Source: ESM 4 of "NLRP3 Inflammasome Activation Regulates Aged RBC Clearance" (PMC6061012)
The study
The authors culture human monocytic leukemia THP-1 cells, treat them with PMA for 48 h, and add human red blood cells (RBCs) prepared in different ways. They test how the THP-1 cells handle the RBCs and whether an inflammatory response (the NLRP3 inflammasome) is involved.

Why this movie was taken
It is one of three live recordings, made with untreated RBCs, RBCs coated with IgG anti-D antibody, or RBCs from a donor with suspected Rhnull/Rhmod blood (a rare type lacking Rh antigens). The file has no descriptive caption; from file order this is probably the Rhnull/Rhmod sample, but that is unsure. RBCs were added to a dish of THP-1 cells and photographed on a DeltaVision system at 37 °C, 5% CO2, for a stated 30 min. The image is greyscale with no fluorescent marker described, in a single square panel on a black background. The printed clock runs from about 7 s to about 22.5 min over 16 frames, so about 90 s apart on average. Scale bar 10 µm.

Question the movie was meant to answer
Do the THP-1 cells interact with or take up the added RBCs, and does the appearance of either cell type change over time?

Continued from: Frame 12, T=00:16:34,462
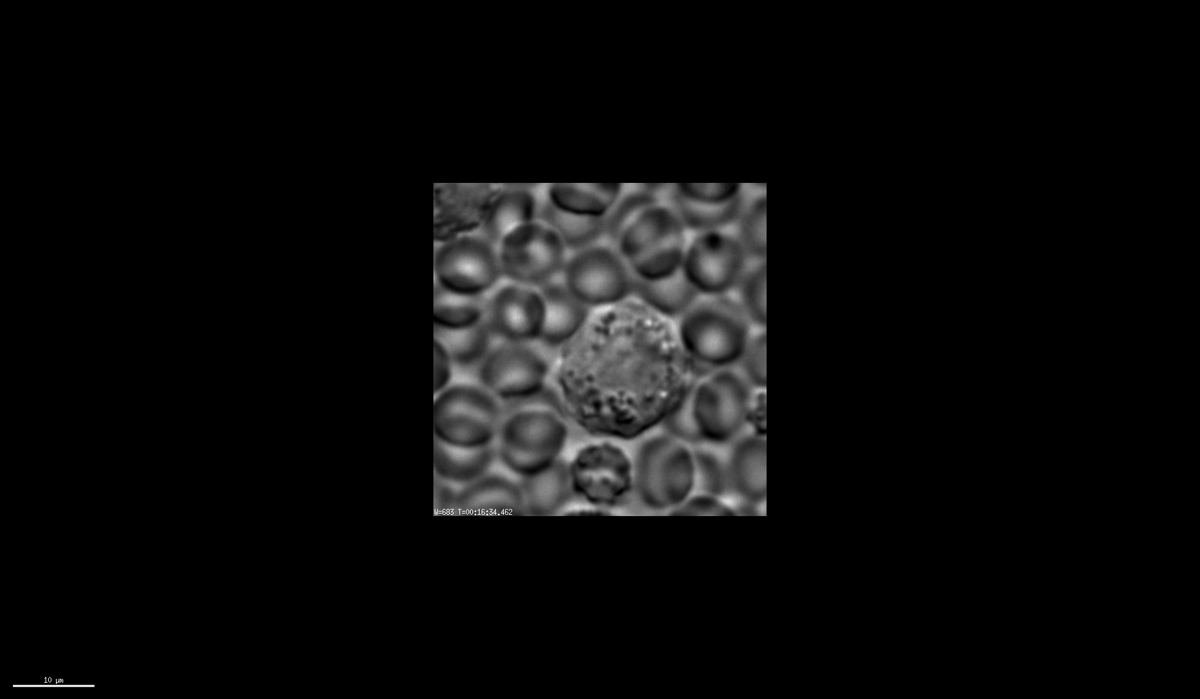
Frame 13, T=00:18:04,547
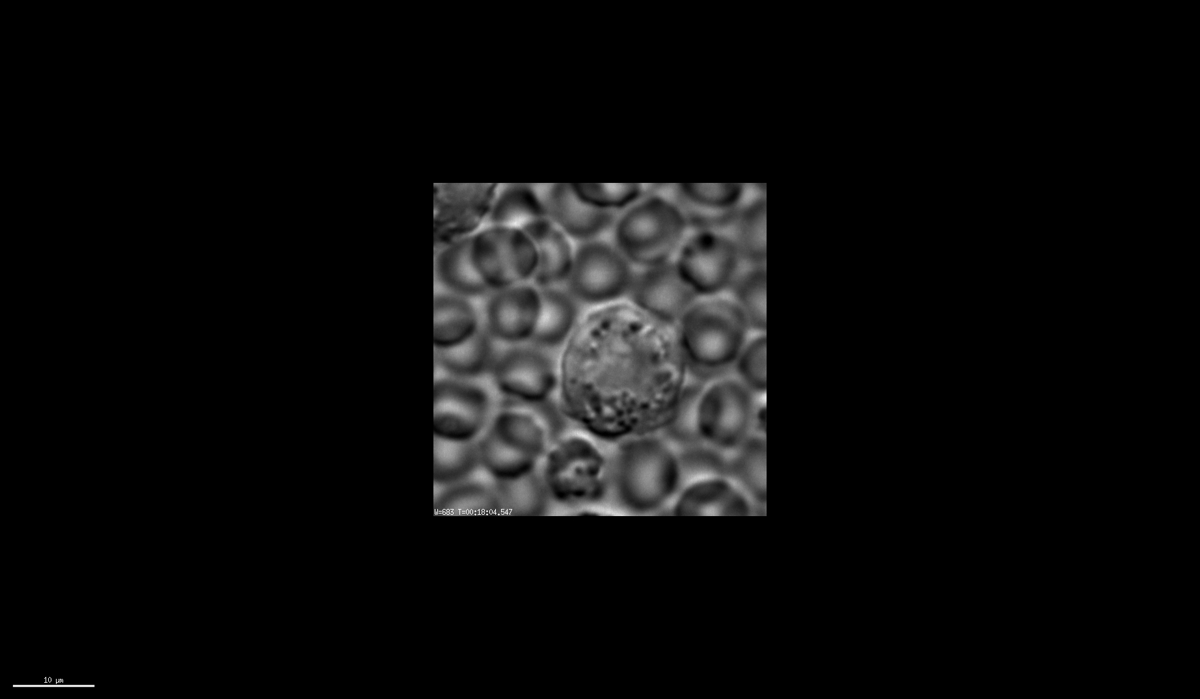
The THP-1 cell has not built on its earlier cortical remodelling. Its ruffle-like corners largely smooth into a continuous, thin membrane outline, and the pale point facing the left RBC disappears. The cell is slightly narrower across, about 15.5 µm, but remains about 17 µm in the other direction, so a small protrusion probably retracted while the cell body hardly changed size; a different focal plane could also expose a smoother edge. My suggestion that spreading had begun is therefore weakened.

That left RBC shifts about 1.5 µm toward the phagocyte and shows a small dark knob on its near side, perhaps early crenation or a tilted rim. It remains about 1 µm away, with no cup reaching it. Crenation does appear to advance on the overlying RBC beyond the upper-right side: a second, fainter knob joins the first and its rim begins to look scalloped, although about 5 µm separates it from this THP-1 cell. The upper RBC, the most persistent neighbour, now shows a narrow gap from the margin, arguing against firm adhesion. The echinocyte slides another 3 µm and becomes more lopsided, so rolling or further deformation continues without capture.

Vesicles or droplets crowd the THP-1 cell's lower edge, where the membrane bulges slightly, but none is RBC-sized.

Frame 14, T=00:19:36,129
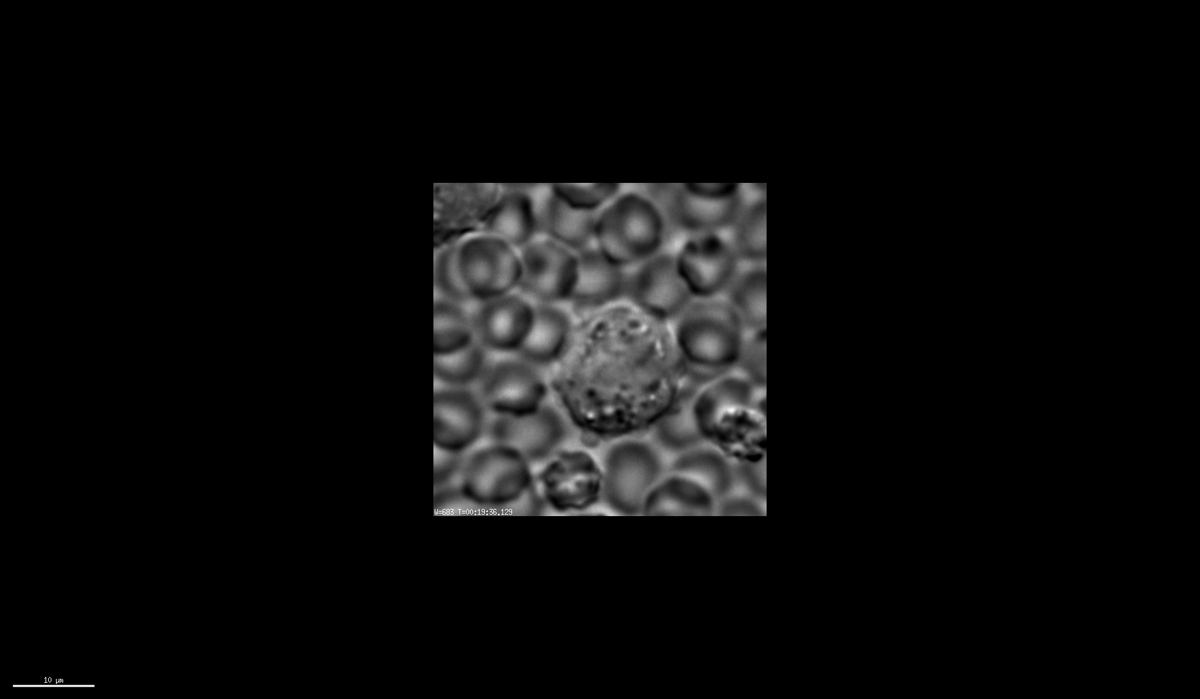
The THP-1 cell becomes ruffled and angular again, so its cortex is probably cycling between protrusion and retraction rather than progressing to uptake. The thin, smooth outline of 90 s ago gives way to an uneven margin with a blunt corner facing the left RBC, still about 1 µm away. With that corner extended the cell spans about 16.5 µm again, without a cup. Some inclusions switch from dark to refractile, so a focus change may exaggerate the remodelling.

A pale, round body about 2 µm across now lies against the lower edge, where the membrane bulged earlier. It could be a small bleb or shed vesicle, or simply debris or a platelet that drifted in; a visible neck is lacking.

The overlying RBC beyond the upper-right side continues to crenate: its second knob is now as dark as the first. The echinocyte shifts about 1 µm farther away, rounder but still knobbed, and the strongly crenated body seen at the right edge moves fully into view over an RBC. The left RBC's knob persists, making early crenation somewhat likelier. The fully crenated cells and the two-knobbed RBC lack contact with this THP-1 cell, so phagocyte attack need not explain their shape.

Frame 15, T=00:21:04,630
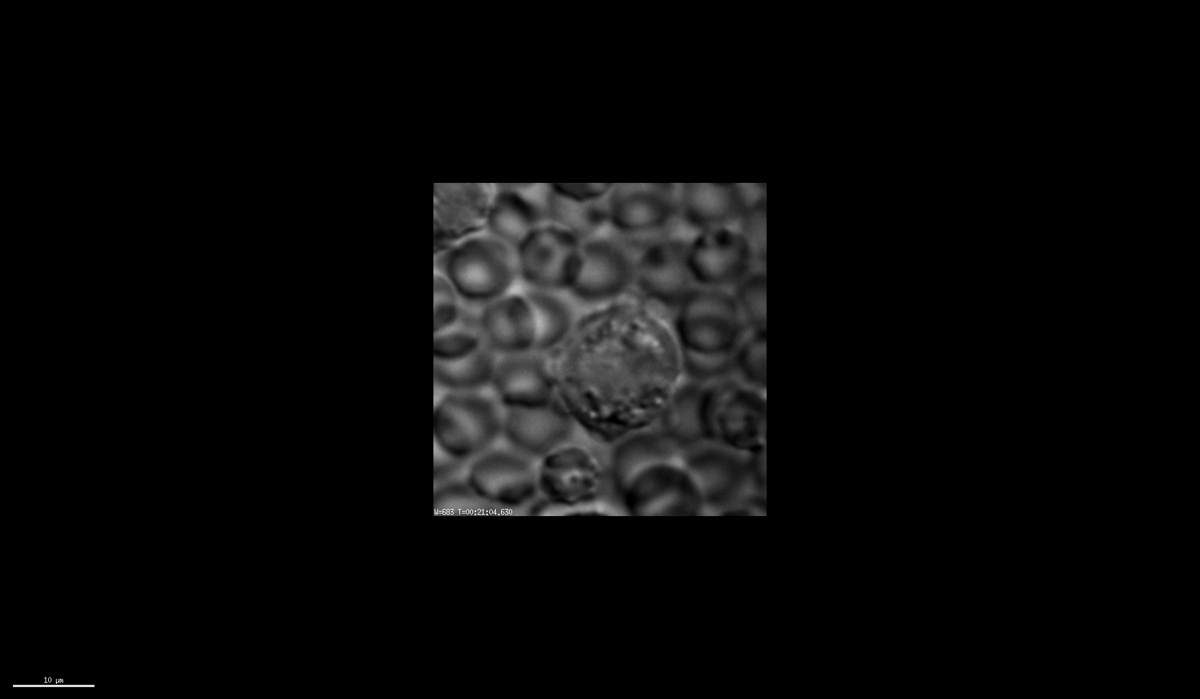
The THP-1 cell keeps remodelling its surface, and contact with the left RBC now becomes plausible, but without uptake. That RBC moves about 1 µm closer, nearly closing the gap, and small pale lobes at the THP-1 margin lie beside its upper edge. These could be ruffles or small blebs touching the RBC; overlap at different heights could look the same. The RBC itself shifted, so the phagocyte need not have reached out, and no cup wraps it. Its dark knob is hard to see, but the whole view is dimmer and softer here, so this does not count against early crenation.

Similar pale lobes appear along the THP-1 cell's upper margin, while its right edge is smooth and its lower edge tapers to a blunt point. Remodelling is therefore local, although focus has changed somewhat. The small round body below is gone from view, so it was probably loose or a transient bleb.

Crenation is probably spreading through the RBC layer. The overlying RBC beyond the upper-right side keeps both knobs despite the dimmer view, and the persistent upper-right neighbour now shows a dark spot of its own. The echinocyte stays put and knobbed, and the second crenated body still overlies its RBC, neither captured. The THP-1 inclusions stay peripheral, none RBC-sized.

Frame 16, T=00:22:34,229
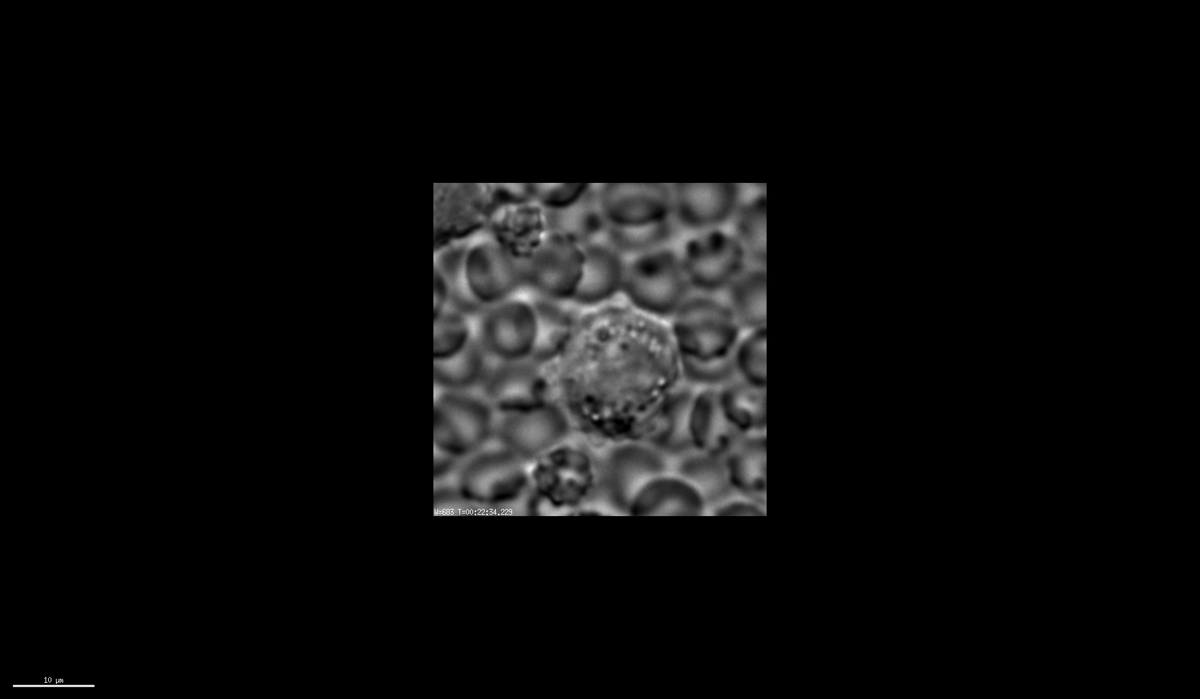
The THP-1 cell extends its surface into gaps between its RBC neighbours, but its contacts still do not become engulfment. A blunt point about 1 µm high rises between two upper RBCs, the upper-right edge straightens beside them, and the pale lobes toward the left RBC persist. A faint, irregular fringe also lies beyond the lower inclusions. These fit actin-driven ruffles or early spreading, although sharper focus may exaggerate them. The lower inclusions appear more compact, while discrete small bodies resolve above; none is RBC-sized.

Crenation now affects several RBCs. The left RBC's dark knob is plain again, the upper-right neighbour keeps its dark spot, and the overlying RBC beyond it carries two strong knobs on a scalloped rim. The echinocyte stays nearby, more evenly knobbed, while another crenated body appears against the granular cell at the corner, probably a second THP-1 cell, and an RBC between that body and our phagocyte has a scalloped edge. The overlying RBC gained its knobs one after another since about 13.5 min without touching this phagocyte, which favours RBC ageing, intrinsic fragility or dish conditions over THP-1 attack, although the newest crenated body does lie against a neighbouring cell.

Across about 22 minutes, this one cell shows active remodelling but no visible uptake, which cannot by itself establish how Rh status affects recognition.

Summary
A PMA-treated THP-1 cell can engulf an RBC only if recognition follows contact. From other work, Fcγ receptors drive an actin-rich cup within 2–3 min and complement receptor 3 can also let RBCs sink in without a cup (PMC7948798), while RBC CD47 restrains uptake through SIRPα. At 7 s the THP-1 cell is round, about 16 µm wide and untouched. RBCs settle over the next minutes, lie against it by about 6 min and pack around it by 12 min. Most neighbours shift or are replaced, and flattened interfaces are explained at least as well by crowding as by adhesion. A second granular cell at the corner moves or spreads about 2 µm into view over the first 10 min.

From about 15 min the THP-1 outline grows angular, and its margin then alternates between ruffled and smooth. By 22.5 min a blunt point rises between two RBCs, probably from cortical actin remodelling. Its overall size hardly changes and its vesicles or droplets stay largely peripheral. A crenated RBC, probably edge-on, passes at 9 min, another lies nearby from 13.5 min, and one RBC gains knobs one by one from 13.5 to 22.5 min. No cup closes and no RBC-sized inclusion appears.

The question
The movie answers this partly. RBCs come close enough for contact from 6:09 onward, and the packed frames around 12 min show plausible touching, but single-plane images cannot prove adhesion. I saw no uptake by this cell through 22:34. Sampling every 90 s should catch part of a 2–3 min cup, but could miss uptake by sinking beneath the plane. Appearance does change: the THP-1 outline goes from smooth (0:07) to angular and ruffled (16:34, 19:36, 22:34), although focus contributes, and several RBCs become crenated. One fully visible phagocyte, followed for less than the stated 30 min, cannot exclude later or rarer uptake; a related THP-1 study measured RBC uptake after 4 h (PMC9546708). The paper's other two recordings, whose RBC preparations are also uncertain, show RBCs without this spread of knobs over about 23 and 45 min. In one, a phagocyte holds RBC-sized round bodies from the first frame, possibly ingested RBCs or vacuoles, so such bodies can be recognised in this kind of image. The dishes also differ in RBC density and magnification, so the effect of Rh status remains open.

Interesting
Crenation spreads through the RBC layer, and one RBC about 5 µm from the central phagocyte acquires its knobs stepwise. This could reflect ATP loss, raised pH, closeness to glass (PMC6474605) or intrinsic fragility. I am confident of the crenation but not its cause. RBCs of each type could be imaged without THP-1 cells, on albumin-coated dishes with controlled pH.

The THP-1 surface ruffles late, after RBCs crowd it. It could be probing neighbours, beginning to spread or responding to illumination. In another of the recordings a phagocyte with few RBCs nearby also shows thin peripheral processes from about 17 min, so crowding may not be needed. Confidence is moderate, because focus drifts. Confocal stacks with an actin reporter, with and without RBCs or an Arp2/3 inhibitor, would separate these.

THP-1 inclusions look denser at the lower edge by 18 to 22.5 min, but the shift is small: the lower part holds about 26–33% of the dark inclusion signal over the first 10.5 min and 33–41% from 18 min. Polarised vesicle transport is therefore only a possibility, and focus could produce the same change. Confidence is low. Lysosome and lipid-droplet dyes, tracked in three dimensions with and without nocodazole, would identify them and test microtubule dependence.

